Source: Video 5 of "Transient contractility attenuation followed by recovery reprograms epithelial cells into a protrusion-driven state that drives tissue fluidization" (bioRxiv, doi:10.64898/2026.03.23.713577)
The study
The authors treat MDCK epithelial cells (dog kidney line) with blebbistatin, a myosin II inhibitor, for 16 h, wash it out, allow 4 h recovery and reseed them (blebbistatin-washout, BWO). Controls receive DMSO and the same washout (DWO). They compare shape, mechanics, movement and ERK signalling in the two populations.

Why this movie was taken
It is part of a set of inhibitor tests asking which receptors act upstream of ERK. Confluent monolayers, DWO left and BWO right, receive the HGFR (c-Met) inhibitor glumetinib (10 µM) at time zero. Cells express EKAREV-NLS, a nuclear FRET sensor of ERK activity, so only nuclei are visible and dark areas need not be cell-free. Hue is the FRET/CFP ratio (warmer presumably means higher ERK activity; no colour scale is printed) and brightness is FRET-channel intensity. Confocal, 20× objective, one frame every 5 min, printed clock from −180 to 360 min. Scale bar 100 µm.

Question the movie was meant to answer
Does inhibiting HGFR change ERK activity or cell movement in either monolayer, and do the two respond alike?

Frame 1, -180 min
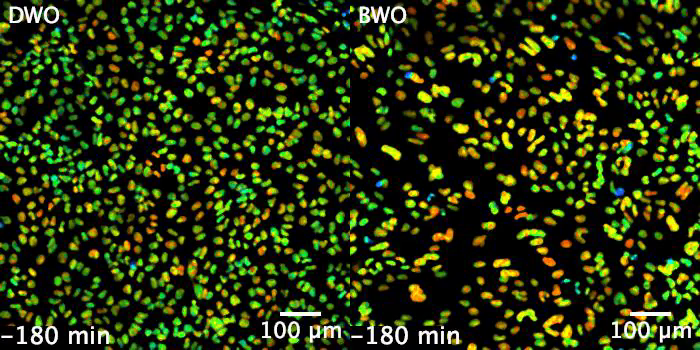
These are two confluent MDCK sheets, held together by cell–cell junctions and moved by actomyosin and protrusions. Receptor tyrosine kinases, including EGFR and HGFR, can activate Ras, Raf, MEK and then ERK. In other MDCK work, ERK activity passes between neighbours as waves that guide collective migration, and HGF both activates ERK and drives scattering. EKAREV-NLS reports the balance of ERK phosphorylation against phosphatases in each nucleus. Glumetinib comes in three hours, so this is baseline; the test is whether HGFR supplies tonic ERK drive or motility, and whether equally in both sheets.

The control cells are densely packed, with small, fairly uniform oval nuclei and ERK activity that varies from cell to cell, with patches of higher and lower ratio. The blebbistatin-washout cells have fewer, more widely spaced nuclei, many of them large, elongated, bent or lobed, or touching in clusters. Because myosin II drives cytokinesis, some are probably polyploid or multinucleate after failed division, though overlapping neighbours could look similar. The wide gaps probably reflect larger, spread cells. Their FRET ratio appears higher on average, suggesting raised ERK activity before any inhibitor, but a few small, low-ratio nuclei may be dying cells. Movement cannot be judged from one frame.

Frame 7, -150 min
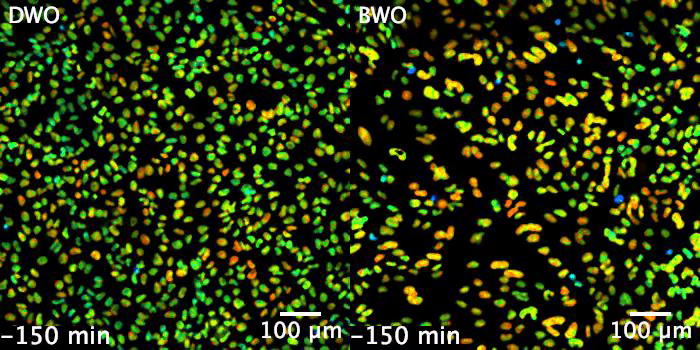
ERK activity is already pulsing in both sheets before the drug, so any response to HGFR inhibition must be judged against this fluctuation. In the control, a high-ratio patch on one side fades while another group of neighbours gains activity. That fits locally coupled signalling, though no travelling wave can be traced. In the blebbistatin-washout sheet, a chain of connected nuclear lobes climbs steadily from low to higher ratio over about 20 min. Its lobes change nearly together, as expected if they share one cytoplasm, which modestly supports the multinucleate reading.

Washout cells also stream as a collective. Their nuclei move at about 27 µm/h, and nearly nine in ten head toward the more densely packed side, so clusters and gaps are carried along largely intact. Control nuclei move at about 15 µm/h with little common direction. High ERK and fast, aligned motion occur together here, but the frames do not show which drives which.

One long washout nucleus opens a dark core at about -170 min and shrinks by roughly a quarter. The sensor stays in a sharp rim instead of spreading through a rounding cell, which argues against mitosis; a fold, vacuole, early collapse or focus change could do this.

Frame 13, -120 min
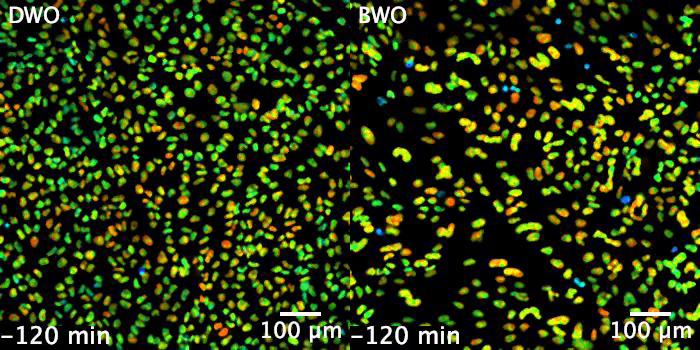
ERK activity keeps fluctuating without glumetinib, so falls as well as rises are normal here. In the control, high-ratio cells become more common in the lower half of the field while other patches stay low; this again fits local coupling, without a traceable wavefront. In the washout sheet, high-ratio nuclei thin out in the lower half, from about 27% to 17%, while the upper half keeps its share. The lobes of a long chain-like nucleus fall in ratio together by about -135 min, then partly recover.

The washout nucleus with the dark core refills by about -140 min as one smooth, bent nucleus, and by -135 min it has regained its original size and sensor signal. This argues against death, and since the sensor never left the nuclear outline, probably against mitosis too; a transient fold, vacuole or tilt out of focus is more likely.

Elsewhere, a small, very low-ratio nucleus appears from about -135 min and looks like paired bodies by -120 min, probably a dying cell. Its high-ratio neighbours were active beforehand, so its death need not explain their ERK activity. Washout nuclei keep streaming the same way, carrying clusters and gaps with them.

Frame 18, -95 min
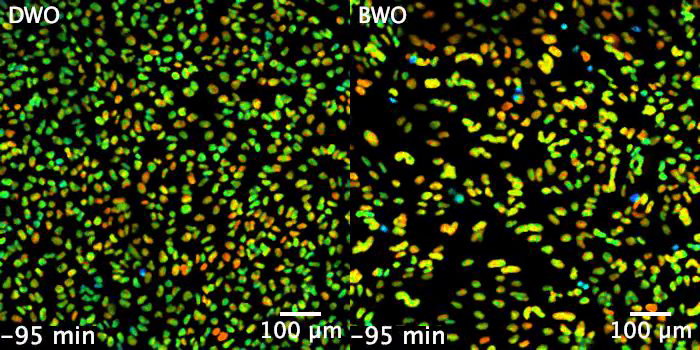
Both sheets remain at a fluctuating baseline, still more than an hour and a half before glumetinib, with ERK activity redistributing among cells instead of trending up or down. In the control, high-ratio cells stay concentrated in the lower half while low patches persist elsewhere, so local bias can outlast individual pulses; still no wavefront can be followed.

In the washout sheet, a ring-like nucleus gradually drops in ratio around its whole loop, while the long chain-like nucleus beside it stays intermediate. ERK can therefore diverge between close neighbours, presumably because they are separate cells.

The paired low-ratio bodies draw into one compact cluster, supporting death over division, and adjacent cells keep fairly high ERK. Another small low-ratio body drifts about 25–30 µm while nearby nuclei shift much less; it is probably a loose or extruded dead cell, so its motion should not count as migration. Most washout nuclei and gaps hold their arrangement.

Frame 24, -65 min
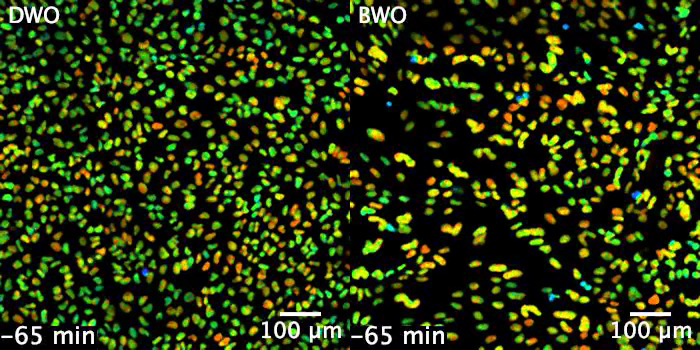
Baseline signalling continues without a common drift in either sheet, an hour before glumetinib. In the control, high-ratio cells thin out in part of the lower half while more appear near the upper and side edges, yet the lower half as a whole still holds the larger share, so the regional bias outlasts this reshuffling; there is still no traceable wavefront.

In the washout sheet, the long chain-like nucleus drops modestly in ratio, while a compact nucleus at its lower end rises by about -80 min and stays high. The ring-shaped nucleus stays low and keeps its hole. Such sharp differences between touching nuclei suggest cell-autonomous ERK pulses alongside any coupling.

One low-ratio body in the middle of the washout sheet drops further in ratio, then vanishes between -85 and -80 min. It was probably a dying cell that detached or left the focal plane. In MCF10A epithelium, apoptotic cells trigger ERK waves in their neighbours (PMC11308913), but no clear ring of activation follows here. Washout nuclei keep moving together, so most gaps and clusters keep their arrangement.

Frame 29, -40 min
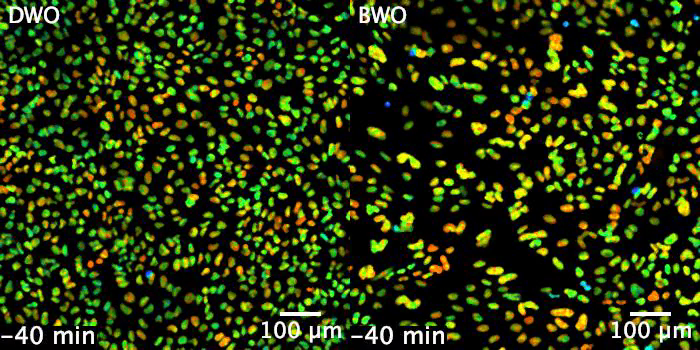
ERK activity is still fluctuating locally in both sheets 40 min before glumetinib, with no common drift. In the control, high-ratio cells become more common in the upper half, in loose groups of neighbours, so the earlier lower-half bias fades. I still cannot follow a wavefront.

In the washout sheet, the ring-shaped nucleus, low until about -60 min, climbs to a high ratio around its whole loop by -50 to -40 min, while the long chain-like nucleus beside it stays intermediate. Its earlier fall was therefore reversible, a slow pulse rather than lasting ERK shutdown. A small group near the large gap also gains activity together. In a stacked chain near the upper edge, however, the top lobe rises while the lower lobes do not, so some chains are probably touching separate cells, not one multinucleate cell.

Just above the ring, a small nucleus shrinks around a dark core by -45 to -40 min; mitosis and death both remain possible. Washout nuclei keep their speed but lose some common direction: the sparser side still streams as before, while the denser side has nearly stopped moving that way.

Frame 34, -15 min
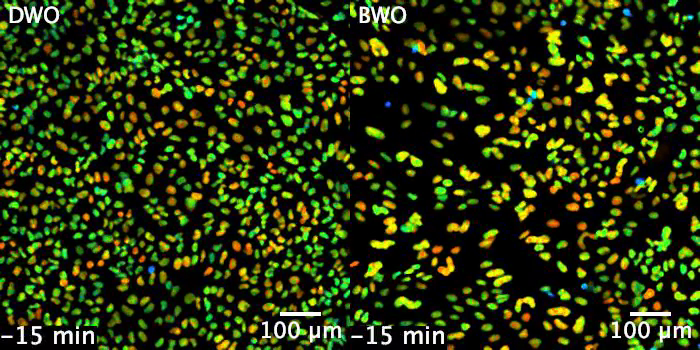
ERK activity is still pulsing locally in both sheets 15 min before glumetinib. The control has crept upward during the baseline, from about 11% high-ratio nuclei at -150 min to about 18%, so a small later fall there could be no more than a return. The washout sheet holds near a quarter. A group of control neighbours in the lower half gains activity by about -20 min while a patch near the upper edge stays low, again without a traceable wavefront.

In the washout sheet, a lobed nuclear cluster near the upper corner beside the sparse region climbs to a high ratio by -30 min, then partly declines by -15 min. Its lobes change nearly together, as expected for one multinucleate cell. Such a peak within roughly 25 min means single-cell falls after the drug will prove little.

The ring-shaped nucleus falls from high to intermediate as its loop opens into an arch, so it was probably a bent nucleus or touching lobes. The small dark-cored nucleus above it persists without dividing, making death more likely than mitosis, though arrest remains possible. Washout nuclei still move at about 24 µm/h, but the denser side now drifts against the rest.

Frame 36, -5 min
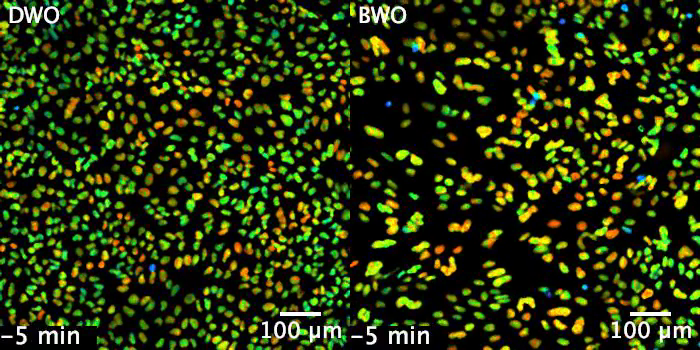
ERK activity stays heterogeneous, without a common rise or fall, in the last frame before glumetinib. In the control, high-ratio cells remain scattered in loose groups while the upper corner patch stays low. The washout sheet still looks higher on average, so the two start from different ERK set points, and each must be compared with its own baseline.

Among the washout cells, an irregular, lobed nucleus in the upper half rises from intermediate to high ratio over 10 min, while large nuclei nearby stay intermediate. In the stacked chain near the upper edge, the top lobe stays higher while the lower lobes drift down, again suggesting separate cells. A small, low-ratio nucleus with a dark core remains undivided, which does not settle its fate.

Most washout nuclei move only a few micrometres, up to about 10 µm, and the gaps persist. A convincing HGFR effect would need to be sheet-wide and outlast these local pulses.

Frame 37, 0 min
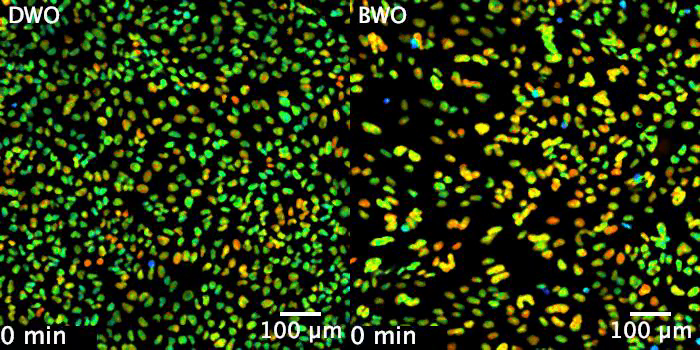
Glumetinib arrives now, and no ERK response can yet be pinned on it. ERK activity drops a little across the control within a single frame: about three-quarters of its nuclei shift to lower ratio and high-ratio cells fall from about 15% to 9%. The washout sheet barely changes and keeps its mix of intermediate and high cells. If HGFR supplied much tonic drive, ERK could fall within minutes of its block, but so abrupt a step in all regions of one sheet looks more like a response to handling or fresh medium than a local pulse; a small HGFR contribution is also possible.

Nuclei in both sheets shift together by roughly 9 µm in the same direction, so this is probably the dish moving during drug addition, not migration. In the washout sheet, a low-ratio body vanishes from one cluster while another appears beside a different nucleus, as if loose dead material had been displaced. A small round nucleus also appears, perhaps a resettled cell.

Two touching washout nuclei come apart, so they were probably separate or overlapping. Neighbour arrangement and gaps otherwise persist.

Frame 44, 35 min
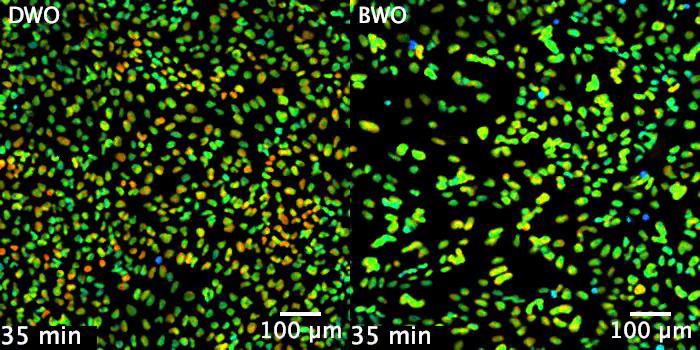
Blocking HGFR lowers ERK activity strongly across the blebbistatin-washout sheet but only slightly in the control, so the washout cells probably depend on HGFR for much of their raised ERK. Their ratio starts to slip by 5 min, drops in nine of ten nuclei by 20 min, then declines more slowly to 35 min. High-ratio nuclei fall from about a quarter to about 1%. Large, lobed and small nuclei fall together, unlike the scattered baseline pulses. That speed fits loss of receptor input while phosphatases remove existing ERK phosphorylation, and is probably too fast to need new gene expression.

The fall is incomplete: a stacked pair stays intermediate and a few nuclei still reach high ratio, so other inputs probably persist. Control cells keep pulsing and recover only part of their step at 0 min, settling slightly below baseline. This argues against a large general drug effect on the sensor, though off-target effects specific to washout cells remain possible.

Washout cells also slow down: nuclear speed falls to about two-thirds of baseline by 35 min, while control nuclei slow much less. Motility thus falls alongside or just after ERK, as expected if HGFR signalling drives their migration, though some slackening may have begun just before addition.

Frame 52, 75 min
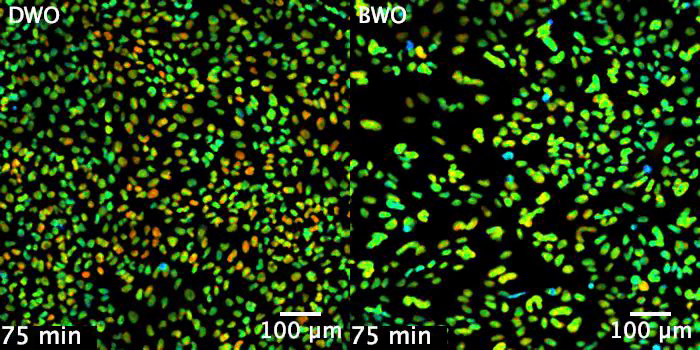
With HGFR blocked, the blebbistatin-washout sheet holds at its lower ERK level, without a clear further fall or recovery after about 50 min. Nuclei of all sizes remain mostly intermediate to low, so the response outlasts the roughly 25-min baseline pulses and looks like a new set point. A few nuclei, including a touching pair and the bent former ring, keep or regain a higher ratio, fitting residual drive from other receptors. Control cells still pulse in groups, slightly below their own baseline: a high-ratio patch loosens while neighbours elsewhere in the lower half gain activity.

Single washout nuclei depart from this plateau. An arched nucleus near the sheet's centre drops sharply between 55 and 60 min, then compacts by 70 min, and a thin nucleus near the lower edge turns very low by 50 min, then partly recovers. The first is probably dying; neither shows that glumetinib is toxic, since similar bodies appeared beforehand.

One lobed cluster separates into smaller nuclei, so it was probably at least partly touching nuclei. Washout migration stays slow, about 14 µm/h against nearly 25 µm/h at baseline, and the shared streaming direction is almost lost. Control nuclei still move at about 15 µm/h, so the two sheets now move at similar speeds.

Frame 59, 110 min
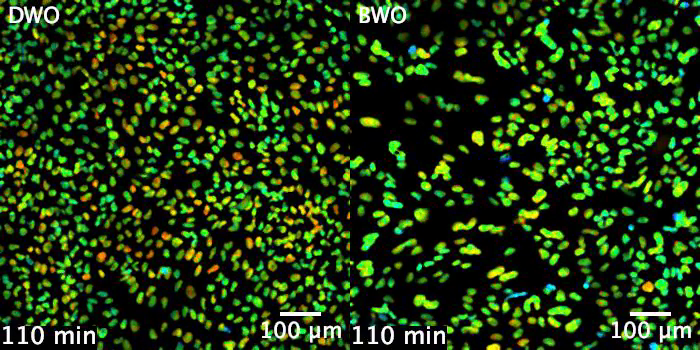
Without HGFR signalling, the blebbistatin-washout sheet stays at its lower ERK level to 110 min, with most nuclei intermediate to low and no recovery, so other receptors or relief of feedback have not restored the lost drive. Control cells still pulse in loose groups around a level slightly below baseline: a high-ratio patch persists near the lower side edge while others thin.

One washout cell in the lower half may be entering mitosis. Its compact nucleus becomes a larger, blurred, round signal between 100 and 105 min, as expected if the nuclear envelope breaks down and releases the NLS sensor into a rounding cell; a shift in focus could look the same. If it is mitotic, its ratio should not be read as ERK, since EKAREV-NLS ratio rises before mitosis (PMC8548211).

The collapsed central nucleus falls further in ratio and dims, supporting death. A faint, high-ratio body travels roughly 60–80 µm within 15 min before stopping beside a lobed nucleus, too fast for typical MDCK crawling and so probably a loose cell. Attached washout nuclei still migrate slowly, without the common direction they had before the drug.

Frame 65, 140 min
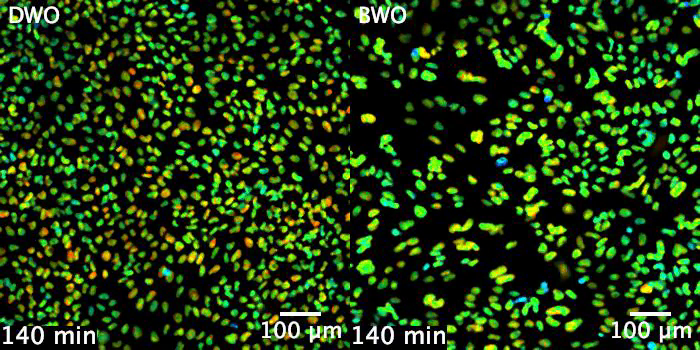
With HGFR blocked, the blebbistatin-washout sheet keeps its lower ERK level through 140 min, with no sheet-wide recovery, so the remaining inputs support activity but do not replace the lost drive. Control cells still redistribute their pulses slightly below their baseline level: high-ratio groups thin in the upper half while others persist or rise lower down, again without a traceable wavefront.

The washout cell that may have been entering mitosis does not visibly divide. Its blurred signal sharpens by about 120 min into one smooth, rounded nucleus that persists, so it either left mitosis undivided, which would add to polyploidy, or merely shifted in focus. At 140 min another compact nucleus, beside the lower gap, turns broad and dim, a possible mitotic entry.

The collapsed central nucleus stays very low and compact, supporting death. Washout nuclei still move at only about 15 µm/h, and their drift has turned round: roughly seven in ten now head away from the denser side, opposite to the baseline stream. Migration is therefore slowed and redirected, not stopped; whether HGFR block caused the turn is unclear, because the original stream was already losing direction before the drug.

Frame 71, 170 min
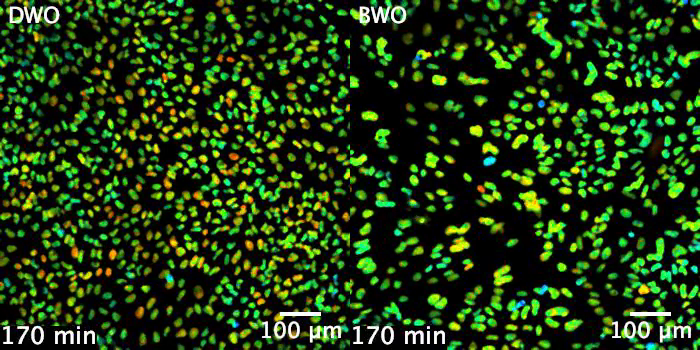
With HGFR blocked, the blebbistatin-washout sheet stays near its lower ERK set point through 170 min, yet single cells can still activate ERK strongly. In one cluster, a small nucleus climbs to a high ratio by about 150 min and stays high without its touching neighbours following, so the remaining drive looks local and probably comes from other receptors. Control cells keep pulsing in groups, though high-ratio cells are now about 8%, fewer than in its baseline.

The compact central nucleus turns smooth, oval and brighter from 150 min and partly regains ratio, so my claim that it was dying now looks doubtful. It travels about 30 µm alongside a lobed neighbour while a nearby nucleus barely shifts, so HGFR block slows movement without abolishing it.

The rounded nucleus from the possible mitosis becomes irregular and breaks into separate bodies by 155 min, which then fade into two groups of faint remnants. Envelope breakdown at a mitotic entry, nuclear rupture or death could each disperse the sensor. The broad, dim nucleus beside the lower gap cannot be followed, so its fate stays open.

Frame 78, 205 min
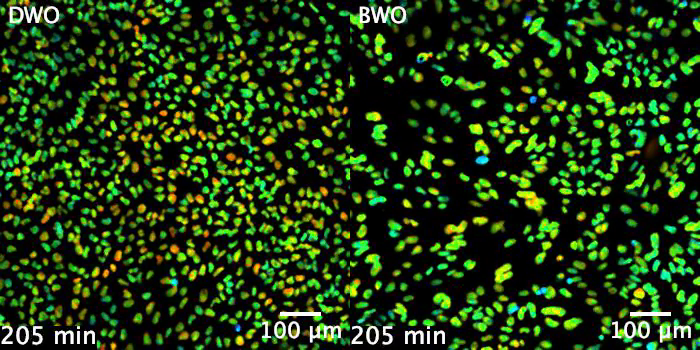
With HGFR blocked, the blebbistatin-washout sheet stays near its lower ERK set point through 205 min, and its cells still produce transient ERK pulses. The small nucleus that climbed by 150 min stays high until about 180 min, when a nucleus beside it also brightens in ratio. Both then decline towards intermediate by 205 min. Brief local coupling, or simply coincident pulses, could explain this. Control cells keep pulsing in groups, still slightly below their baseline level.

The dispersed nucleus probably belonged to a dividing cell. Its faint remnants gather into compact nuclear bodies by 180–190 min at two sites about 40 µm apart, one a single nucleus and the other two-lobed, and these persist to 205 min. Re-import of the NLS sensor into reforming daughter nuclei after an abnormal division would look like this, and would show that HGFR block does not prevent division. Fragments of a dying cell remain possible.

The compact central nucleus stays low in ratio but intact beside its lobed neighbour, so its fate remains open. Washout nuclei keep moving slowly, at about 15 µm/h, mostly away from the denser side.

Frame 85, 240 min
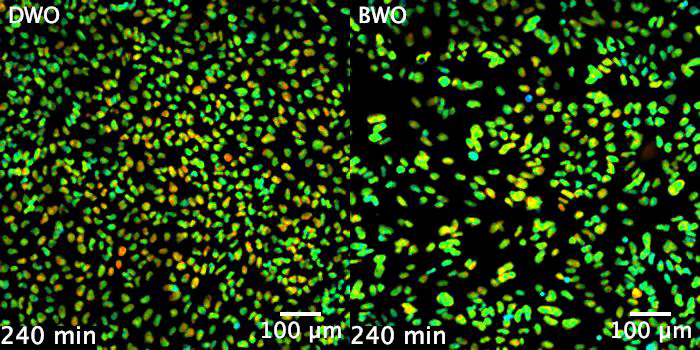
With HGFR blocked, blebbistatin-washout cells can still fire a coordinated ERK pulse, so the lower set point does not mean the pathway or its local coupling is lost. A few nuclei, most near the upper edge, rise at 210 min, and by 215 min a patch of small and lobed nuclei roughly 250 µm long is high. It persists at 220 min and has largely subsided by 230 min, lingering at the lower end. If it spread, it covered the patch at 25 µm/min or more. ERK relay in MDCK cells runs at about 2–4 µm/min (PMC10945702), so step-by-step EGFR-ligand relay is too slow. A fast shared trigger, such as a released diffusible signal or a calcium wave, fits better, but this is a guess. A low-ratio body near the upper end disappears as the pulse begins; apoptotic cells trigger neighbour ERK activity in MCF10A epithelium (PMC11308913), but the link here is unproven.

The rest of the sheet stays mostly intermediate to low, and control cells keep pulsing in groups. The compact central nucleus rounds up and partly regains ratio, weakening the case for death. Washout nuclei keep moving slowly, mostly away from the denser side.

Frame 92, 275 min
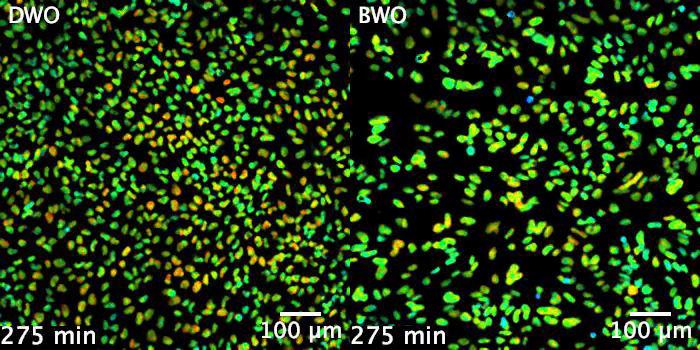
With HGFR blocked, the blebbistatin-washout sheet returns to its lower ERK set point after its coordinated pulse, so residual receptor drive still produces only transient activity. High-ratio nuclei left in the middle of the sheet fall to intermediate by about 260 min. New activity stays local: toward the far side edge, two slender, parallel nuclei climb to a high ratio by 260 min, peak near 265 min and are declining by 275 min, and a few nuclei beside the lower gap also rise. A central touching cluster keeps a high-ratio part against a lower-ratio, crescent-shaped one, probably separate cells. Control cells still pulse in groups, but high-ratio cells are scarcer than at baseline, about 6%.

A faint, blurred, high-ratio body near the side edge disappears by 260 min, probably a loose or out-of-focus cell. The compact central nucleus stays round and low in ratio, so the recovery I noted at 240 min has not continued. Washout nuclei still move together, about eight in ten away from the denser side, but at roughly 16 µm/h they stay well below their baseline speed. Coordination therefore survives HGFR block better than speed does.

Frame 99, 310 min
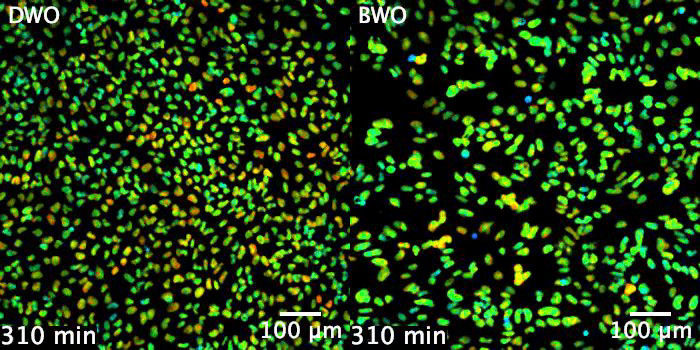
With HGFR blocked, the blebbistatin-washout sheet stays near its lower ERK set point while single cells and small clusters still pulse. The two parallel nuclei return to intermediate, completing a pulse of under an hour. Beside the mid-sheet gap, the upper, elongated part of a chain climbs from intermediate to fairly high by about 300 min while its lower parts stay low, so these are probably separate cells. A nearby cluster peaks around 290–295 min, then declines, and a forked nucleus below becomes modestly more active. Control cells keep pulsing in groups, at the same reduced level.

A small, very low-ratio body crosses the washout sheet in a nearly straight line, roughly 300 µm in 30 min, passing over cells and gaps. That speed fits floating dead material, not MDCK crawling, and no ERK response follows its path. Near the upper gap, a dark-cored nucleus gives way to a compact low-ratio body beside a high-ratio nucleus, probably a dying cell. Attached nuclei keep their slow shared drift, and the gaps persist.

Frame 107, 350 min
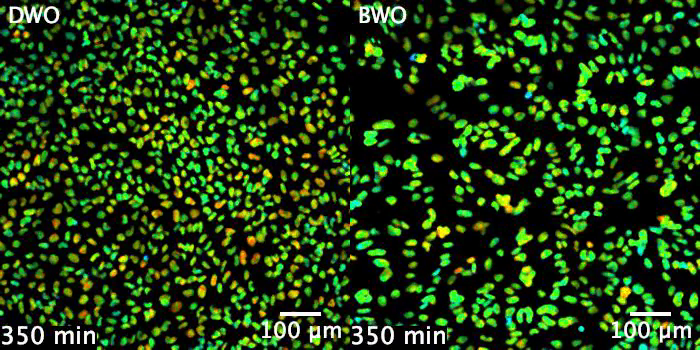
With HGFR still blocked, the blebbistatin-washout sheet stays near its lower ERK set point, now almost six hours on, so its remaining receptor inputs give only local activity. A touching cluster in mid-sheet keeps a high ratio throughout, while one beside the mid-sheet gap draws its parts together over about 20 µm and declines slightly. Control cells keep pulsing, with high-ratio groups shifting within the sheet, though high-ratio cells are down to about 5%.

A round, low-ratio nucleus beside a forked cluster becomes oblong by about 335 min and touches it, arguing that this cell is alive. Two small, high-ratio bodies appear near the lower gap at 345–350 min; they could be daughter nuclei re-importing the sensor, but loose cells are equally possible because no mitosis was followed.

The fast low-ratio body moves nearly 60 µm in 5 min, then disappears by 330 min, supporting floating debris. Attached washout nuclei move at about 14 µm/h, still well below their speed before the drug and close to the control's, so the loss of motility has lasted as long as the loss of ERK drive.

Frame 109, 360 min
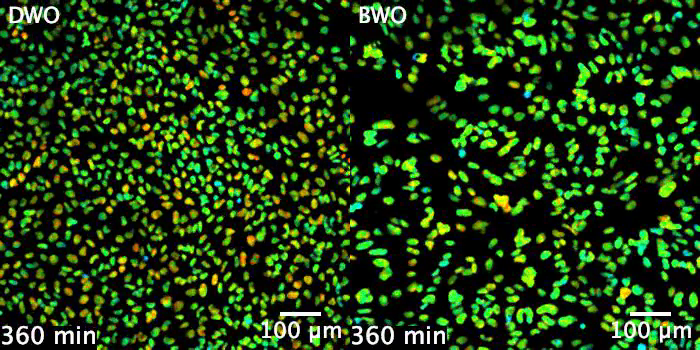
With HGFR blocked for six hours, the blebbistatin-washout sheet ends near its lower ERK set point, while the control still pulses in loose groups at a level only slightly below its baseline. The two sheets therefore respond differently: HGFR probably supplies much of the washout cells' extra ERK drive but little of the control's. The control's small decline may reflect handling and slow drift as much as the drug. With no vehicle-treated washout sheet here, the inference rests on the prompt, sheet-wide fall after addition.

Residual activity stays local. The central touching cluster remains high, while the cluster beside the mid-sheet gap and a dim, forked nucleus nearby fall towards intermediate by 355 min. Near the central cluster, a compact washout nucleus becomes broad, dim and mixed in ratio by 355 min and stays so. This could be envelope breakdown at mitotic entry, though a focus change could look similar and the movie ends before any division.

HGFR block slows washout migration without stopping it: nuclei now move at about 14 µm/h, down from nearly 25 µm/h, whereas control nuclei slowed by only about a tenth. The washout sheet has lost its speed advantage along with its ERK advantage.

